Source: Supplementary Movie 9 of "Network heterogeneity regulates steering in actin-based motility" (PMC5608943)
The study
The authors use a pulsed UV laser to print arrays of 300 nm spots on PEG-coated glass, coat them with the nucleation-promoting factor GST-pWA, and add purified proteins to grow flat, lamellipodium-like actin networks. They test, with a mathematical model, how network density and organisation affect growth. There are no cells.

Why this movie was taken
It shows a complex heterogeneous pattern, a row of adjoining 3 × 5 µm rectangles whose spot density falls stepwise from 8.3 to 2 spots per µm². The standard mix is 6 µM actin (5% Alexa-568 labelled), 18 µM profilin, 120 nM Arp2/3 complex and 25 nM capping protein. Grey signal is taken to be labelled actin. Six panels (two rows of three) each show a network; they are probably repeats of the same pattern, but this is not stated. The caption gives only the movie number. No clock or scale bar is visible, and the frame interval is not given.

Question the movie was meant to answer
How does an actin network grow, and in what direction, when nucleation-spot density is graded along its pattern?

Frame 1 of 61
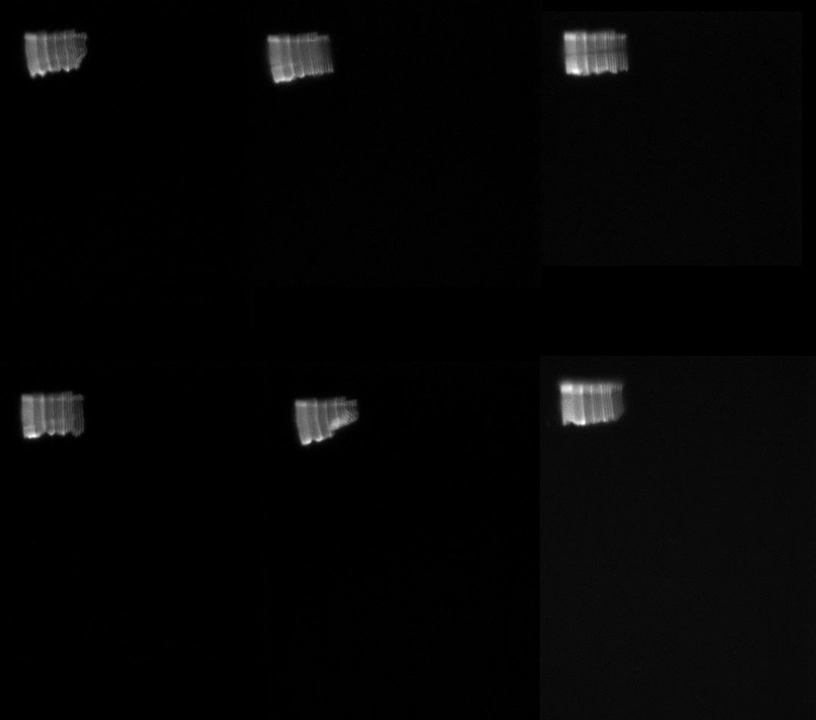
Each network is a branched actin sheet built without cells. GST-pWA on the printed spots activates Arp2/3 complex, which branches new filaments off existing ones. Profilin-actin adds to barbed ends, most of them presumably near the spots, while capping protein stops older ends, so new actin inserted at the pattern should push older network outward, as in a lamellipodium. Where spots are denser, more branches should form and the network should be denser. The experiment asks whether such neighbouring regions, tied together by entangled and crossing filaments, extend at different rates, and whether that mismatch steers the whole sheet.

All six networks have already assembled and extended a short way from what is probably the nucleation pattern, the brighter band along the top edge; the opposite, ragged edge would be the oldest actin. Labelled actin is generally strongest on one side and grades into separate thin streaks on the other, matching a stepwise fall in spot density, with the dense end at left. The bright lengthwise seams may mark joins between rectangles. The dense side already reaches farther in several networks, clearly in the lower middle one, whose sparse side is short and crumpled, but in others the front is nearly level. No network is strongly bent yet, and one frame cannot give growth rates.

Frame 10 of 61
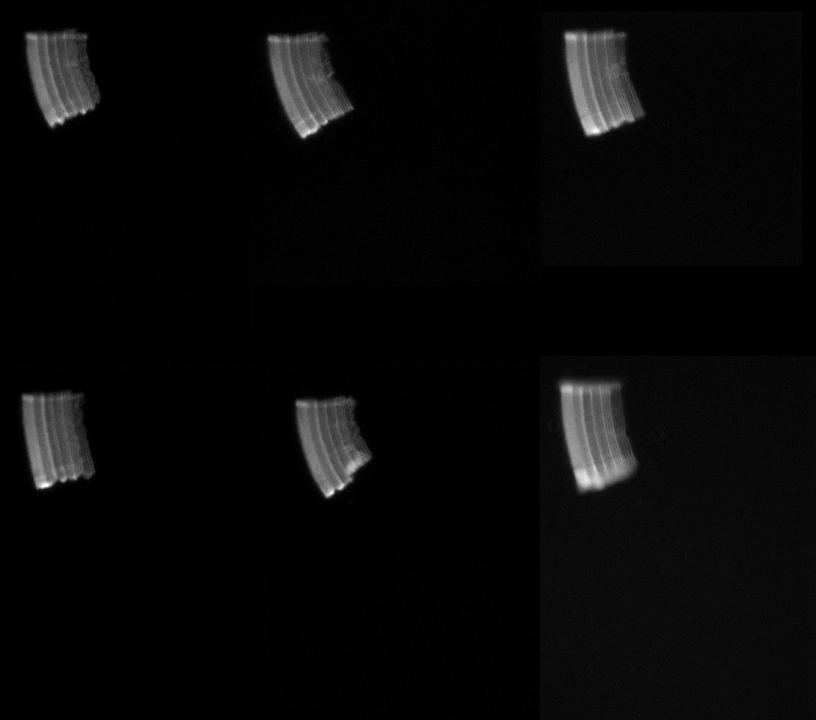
The networks are now steering toward their sparse sides. All six have more than doubled in outer-edge length, the two right-hand ones nearly tripling, and all curve the same way, with the dense side on the outside of the bend and reaching farther. Actin nucleated at the dense spots therefore extends faster, and because the regions stay joined, the mismatch probably turns the whole sheet instead of shearing it apart. More branches pushing together may make dense growth more efficient: in a closely related assay, denser patterns made faster networks although single filaments elongated at the same rate (PMC6417862). Local monomer depletion alone would predict the opposite.

The pattern band stays put while the bright old ends move away, and the notched end of the lower middle network is carried outward largely intact. This supports insertion at the pattern. The seams curve smoothly from the band, probably tracing the actin's path from each join.

On several inner edges the sparse actin is now kinked or loosely meshed, most clearly in the upper middle network. This weak network is probably buckling as the sheet bends, though local detachment from the pattern is possible.

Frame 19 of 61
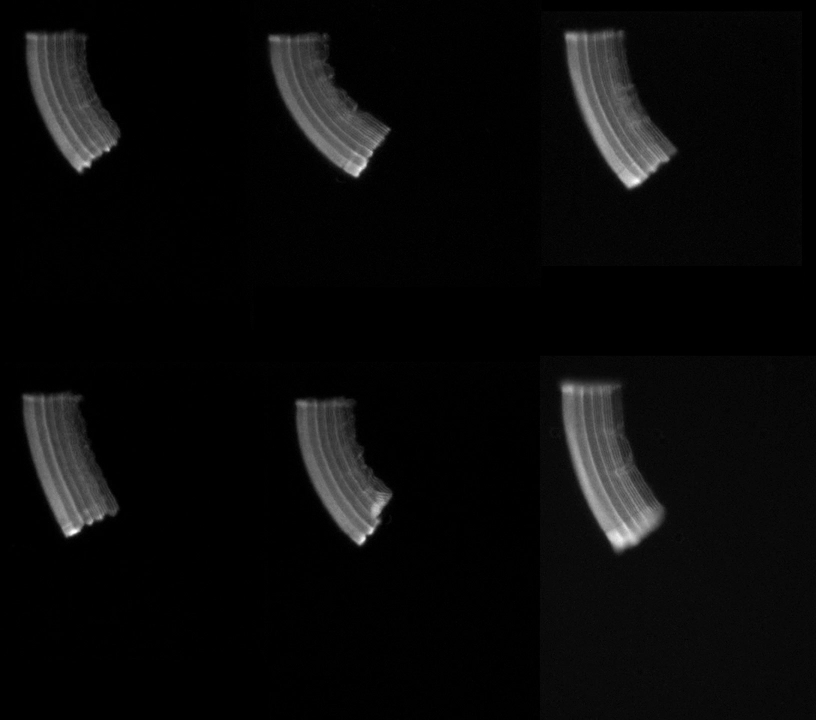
The networks keep extending at a nearly steady pace, and the dense side keeps its lead. Outer edges have lengthened by roughly half to two-thirds in all six, the same absolute gain as in the interval before. The monomer pool is therefore not running down, although a steady local shortage at the pattern would also allow constant speed. New actin still leaves the fixed pattern nearly straight, and the ends swing further toward the sparse side as arcs lengthen. A constant speed difference across a connected sheet would give this fairly even curvature. Bending is strongest in the upper middle network and weakest in the lower left, so repeats of one design would differ in coupling or speed contrast.

In the lower right network, a kink in the sparse streaks travels outward with the sheet while another lies nearer the pattern, so folds form repeatedly and are carried along. This favours buckling: the stiffer dense side probably sets the arc and compresses the inner edge, which has more length than fits, whereas pulling on the sparse actin would tend to straighten it. The bright old ends and the lower middle notch persist, so the older network shows little turnover.

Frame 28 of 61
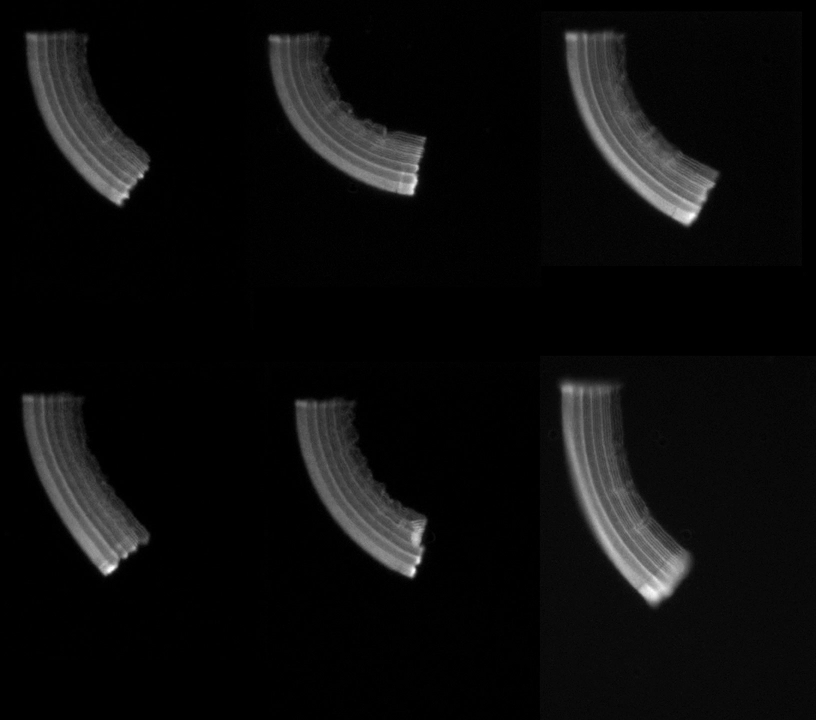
The networks keep turning because the dense side adds length faster at the pattern, but the actin they add is becoming thinner. Just beyond the pattern, the dense strip now carries about a third less labelled actin than in the first frame and the sparsest strip about half as much, while the old network has kept its signal. Bleaching of the sheet would not spare the old actin, so fewer filaments are probably inserted per length of network, as falling Arp2/3 complex or activator near the spots could cause; a focus change could contribute. Outer edges still lengthened by over a third, at the earlier absolute gain per frame, so speed has not followed density. In the upper middle network the outer edge gained clearly more than the inner outline, and its old end has swung to point almost sideways.

In the lower right network, two kinks in the sparse actin moved outward together at nearly constant spacing, with only fine ruffles behind them. Older network is thus carried passively, with insertion at the pattern. Elsewhere, as in the upper middle network, the inner edge stays ruffled.

A thin line crosses the dense strip behind the bright old end in the upper middle and upper right networks. It was there from the first frame at much the same distance from the end, so it marks an early density boundary, not a new crack.

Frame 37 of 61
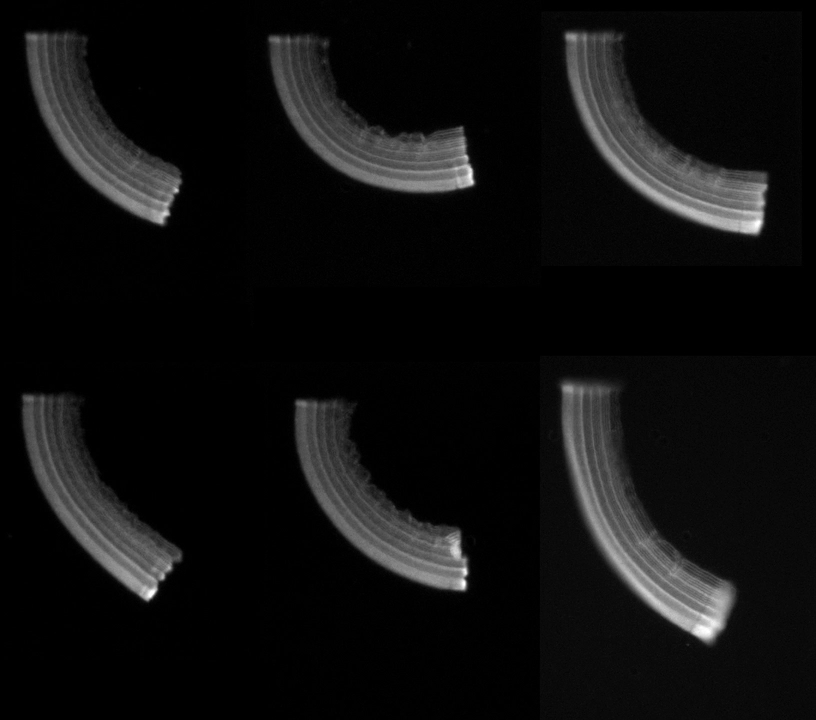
The networks now convert their steady growth contrast into large turns. The upper middle sheet has rotated just past a right angle, so its old end points slightly back toward the pattern side, while the upper right and lower middle ends approach a right angle. Outer edges lengthened by roughly a quarter, within about a tenth of the earlier absolute gain, and the arcs keep nearly the same radius. That fits a constant speed gradient across a coherent sheet.

Newly inserted actin on the dense side has nearly stopped dimming, and the brightness contrast between dense and sparse strips beside the pattern is larger than at the start. Density therefore fell early while speed held, so the two are not simply proportional over time.

In the upper middle network the inner arc is only about two-thirds as long as the outer. This probably understates sparse-side growth, because some of that actin is stored in rounded folds, now more numerous toward the old end. The lower right kinks again move outward as a pair. The density boundary behind the upper middle end travels with it without widening, as an intact sheet would carry it. The lower left sheet still turns least.

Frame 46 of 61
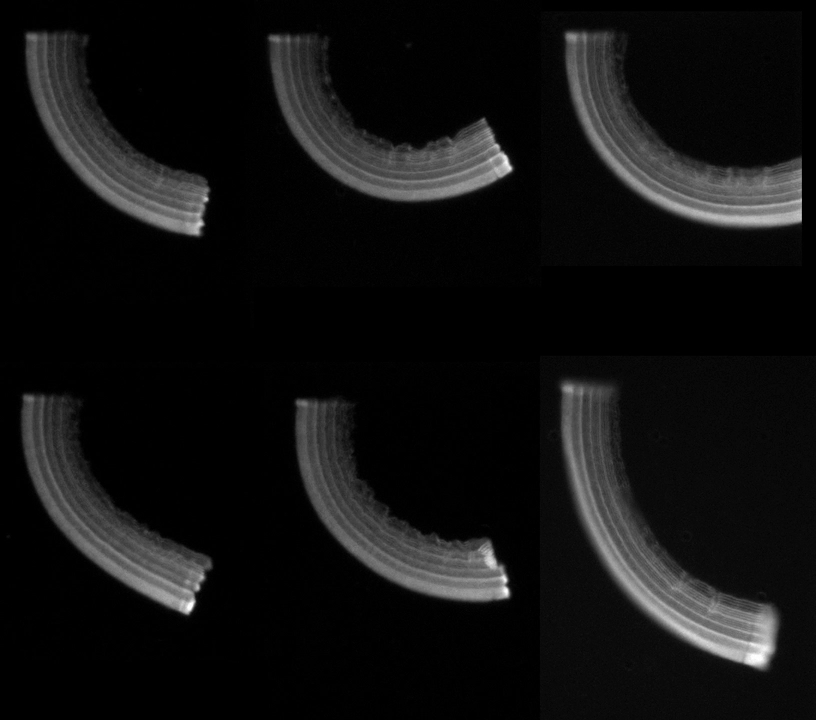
The networks keep turning because dense spots are still adding length faster than sparse ones, but four of the six have begun to slow. Outer edges grew by roughly a fifth; the gain per frame is about a tenth smaller than in the last interval in the two left-hand and two middle sheets, and nearly unchanged in the two right-hand ones. Visible ends rotated a further 11 to 18 degrees or so, less than before in most sheets. Because new actin also carries less label than at the start, a declining supply of monomer or Arp2/3 complex is possible, as is resistance from the lengthening sheets. The upper middle and lower middle sheets now point back toward the pattern side, and the upper right sheet has passed a right angle, its end running out of the panel. The lower left has turned least in total, but its latest rotation is similar to the others, so the repeats now differ less in turning rate than in accumulated bend.

Short transverse bands cross the sparse streaks in the upper middle and upper right networks, as compression folds would. The paired lower right kinks moved outward together again with little change in spacing, and the lower middle notch persists. Old actin therefore still behaves as a coherent, slowly remodelled sheet, probably entangled across the joins.

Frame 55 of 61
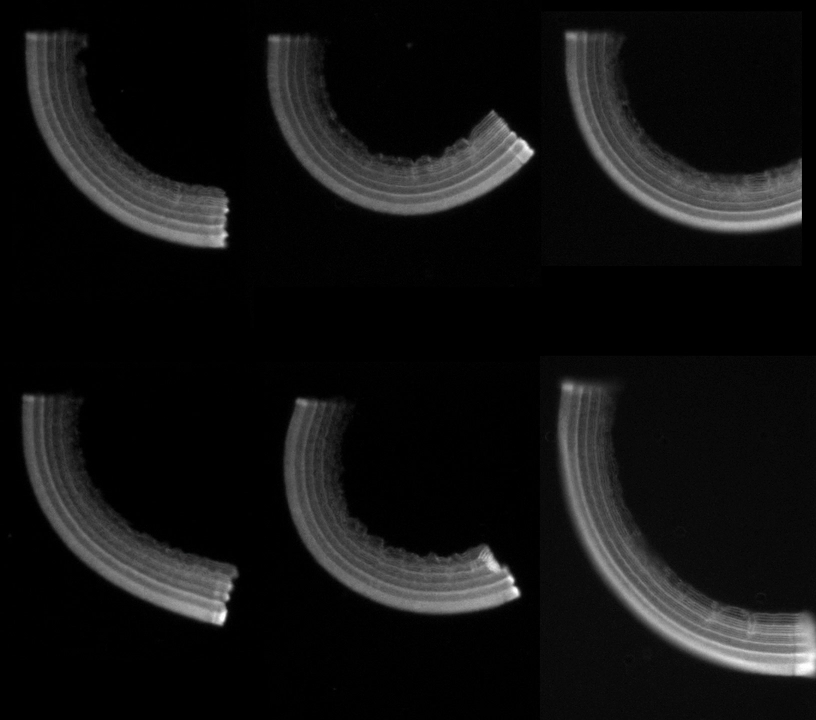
The dense side is still out-building the sparse side, but the lower middle network's old end has nearly stopped moving, and its new actin bows the base outward instead. The end advanced by less than a fifth of the length its outer edge gained, where earlier the two matched. Its dense edge, until now nearly straight off the pattern, swings outward by almost a fifth of the sheet's width while the end keeps rotating on the spot. The end is probably held on the glass, so insertion at the pattern buckles the flexible base. The upper middle end also advanced only about half of what its base added, widening the arc, and the lower right sheet bows faintly. In another movie from this study, a long network of even density bowed in the same way while its end barely moved, so graded density is not required.

Outer edges lengthened by roughly an eighth to a seventh. The absolute gain is now about a third below the early value in the left-hand sheets and a fifth below in the middle ones, so slowing is real; the lower right shows little while its end is in view. The upper left and lower right ends have reached about a right angle, and the latter's kinks again moved outward at unchanged spacing. In the upper left sheet, a small gap has opened in the sparse actin just beside the pattern, either a fresh buckle or a local tear.

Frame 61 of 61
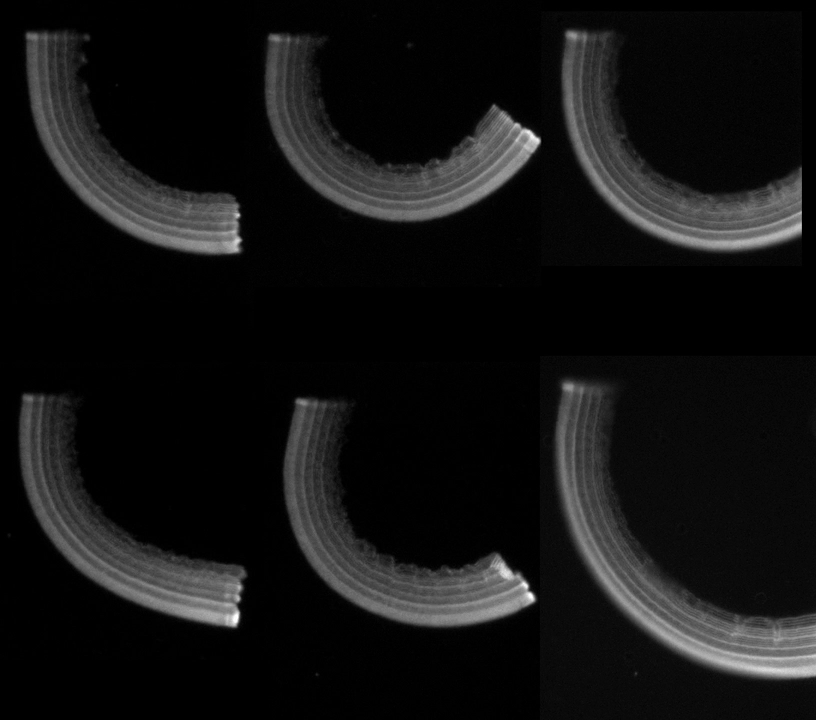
The lower middle network's held end has now come free: after staying almost still, it jumped forward by about as much as one earlier step, and the outward bow at its base partly relaxed. That stall and release is what a sheet sticking to the glass and storing bend in its flexible base would do, and it fits lost anchorage at the pattern poorly. The sheets are still steered by the dense side, but more of the new actin widens the arcs. In the upper right network, the bend is pushed farther from the pattern and the base bows slightly past the dense edge; the lower left and lower right show fainter bows. Resistance from long sheets therefore seems general, with firm sticking in one.

Outer edges lengthened by about 7 to 8% in the four sheets that can be measured. Their growth per frame is now about a quarter to two-fifths below the early rate, so they have slowed clearly, though load and falling protein supply cannot be separated here. The lower left end has nearly reached a right angle. In the upper left sheet, the gap in the sparse edge moved outward with the actin and a second opened behind it, favouring intermittent buckling or tearing over lasting detachment. The lower right kinks kept nearly their spacing, as passive transport predicts.

Overall, graded nucleation turns connected networks toward their sparse side.

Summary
GST-pWA on the printed spots activates Arp2/3 complex, and the resulting branched actin grows by insertion at the pattern, pushing older network away. Times are frame numbers because the interval is unknown; the 61 frames hold only 21 distinct images. By frame 1, all six networks were short sheets, with little bending. By frame 10 they curved toward the sparse side, and by 19 the arcs were clear, with dense actin on the outer edge. Old ends, notches and folds travelled outward largely intact, so the old network behaved as a coherent sheet with little visible turnover. Outer edges gained nearly constant length through about frame 37. Four sheets then slowed, to about a quarter to two-fifths below their early rate by 61; the two right-hand sheets held nearly steady until their ends left view. New actin beside the pattern lost about a third of its signal by frame 28, before any clear slowing. The upper middle sheet passed a right angle by frame 37, and most others reached or passed one by 61. From about frame 49, the lower middle end stalled and its base bowed outward, until the end jumped free at 61; other bases bowed more weakly. The sparse inner edge repeatedly buckled, probably under compression from the stiffer dense side.

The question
The movie clearly answers the direction question for this pattern: a connected network with graded nucleation curves toward its low-density side, because its dense side lengthens faster. All six networks do this, as frames 10, 19 and 37 show, and continue to 61. It answers the mechanism only partly. Longer outer arcs fit faster dense growth, but folds hide some sparse length, and the speed of each region was not measured separately. In a related assay, graded networks also steered toward low density, and modelling says a joined sheet always turns toward its slower part (PMC6417862). Other movies from this study add caution: networks of even density also bend, one to about a right angle, and one two-density network curves toward its brighter half under conditions not known here. Agreement among six repeats is therefore the stronger evidence. Unjoined rectangles are absent, so the role of mechanical coupling is inferred from the smooth, unbroken seams. Why denser networks grow faster is not shown.

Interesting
Sparse inner edges buckle repeatedly, and the paired lower right folds travel outward at nearly fixed spacing (frames 19–61). This could mean the dense side compresses sparse actin that adds more length than the arc can hold. I am fairly confident of transport, moderately of compression. Photobleached marks and varied density steps would test it.

The lower middle end stalls while its base keeps adding actin and bows outward, then the end jumps and the bow partly relaxes (frames 46–61). The end probably stuck to the glass and let go. Confidence is moderate to fairly high for a held end, lower for what held it. Changing surface passivation or medium viscosity, or cutting off the old end, would help.

New actin on the dense side dims by roughly a quarter to a half and the sparsest strip by about two-thirds or more, while older network keeps or gains signal. Falling local Arp2/3 complex or activator could thin the network without slowing it at first, and sharpen the density contrast. Confidence is moderate for the thinning, low for its cause, since focus or display scaling could contribute and no labelled Arp2/3 complex is shown. Labelled Arp2/3, thickness imaging and varied Arp2/3 concentration could separate these.

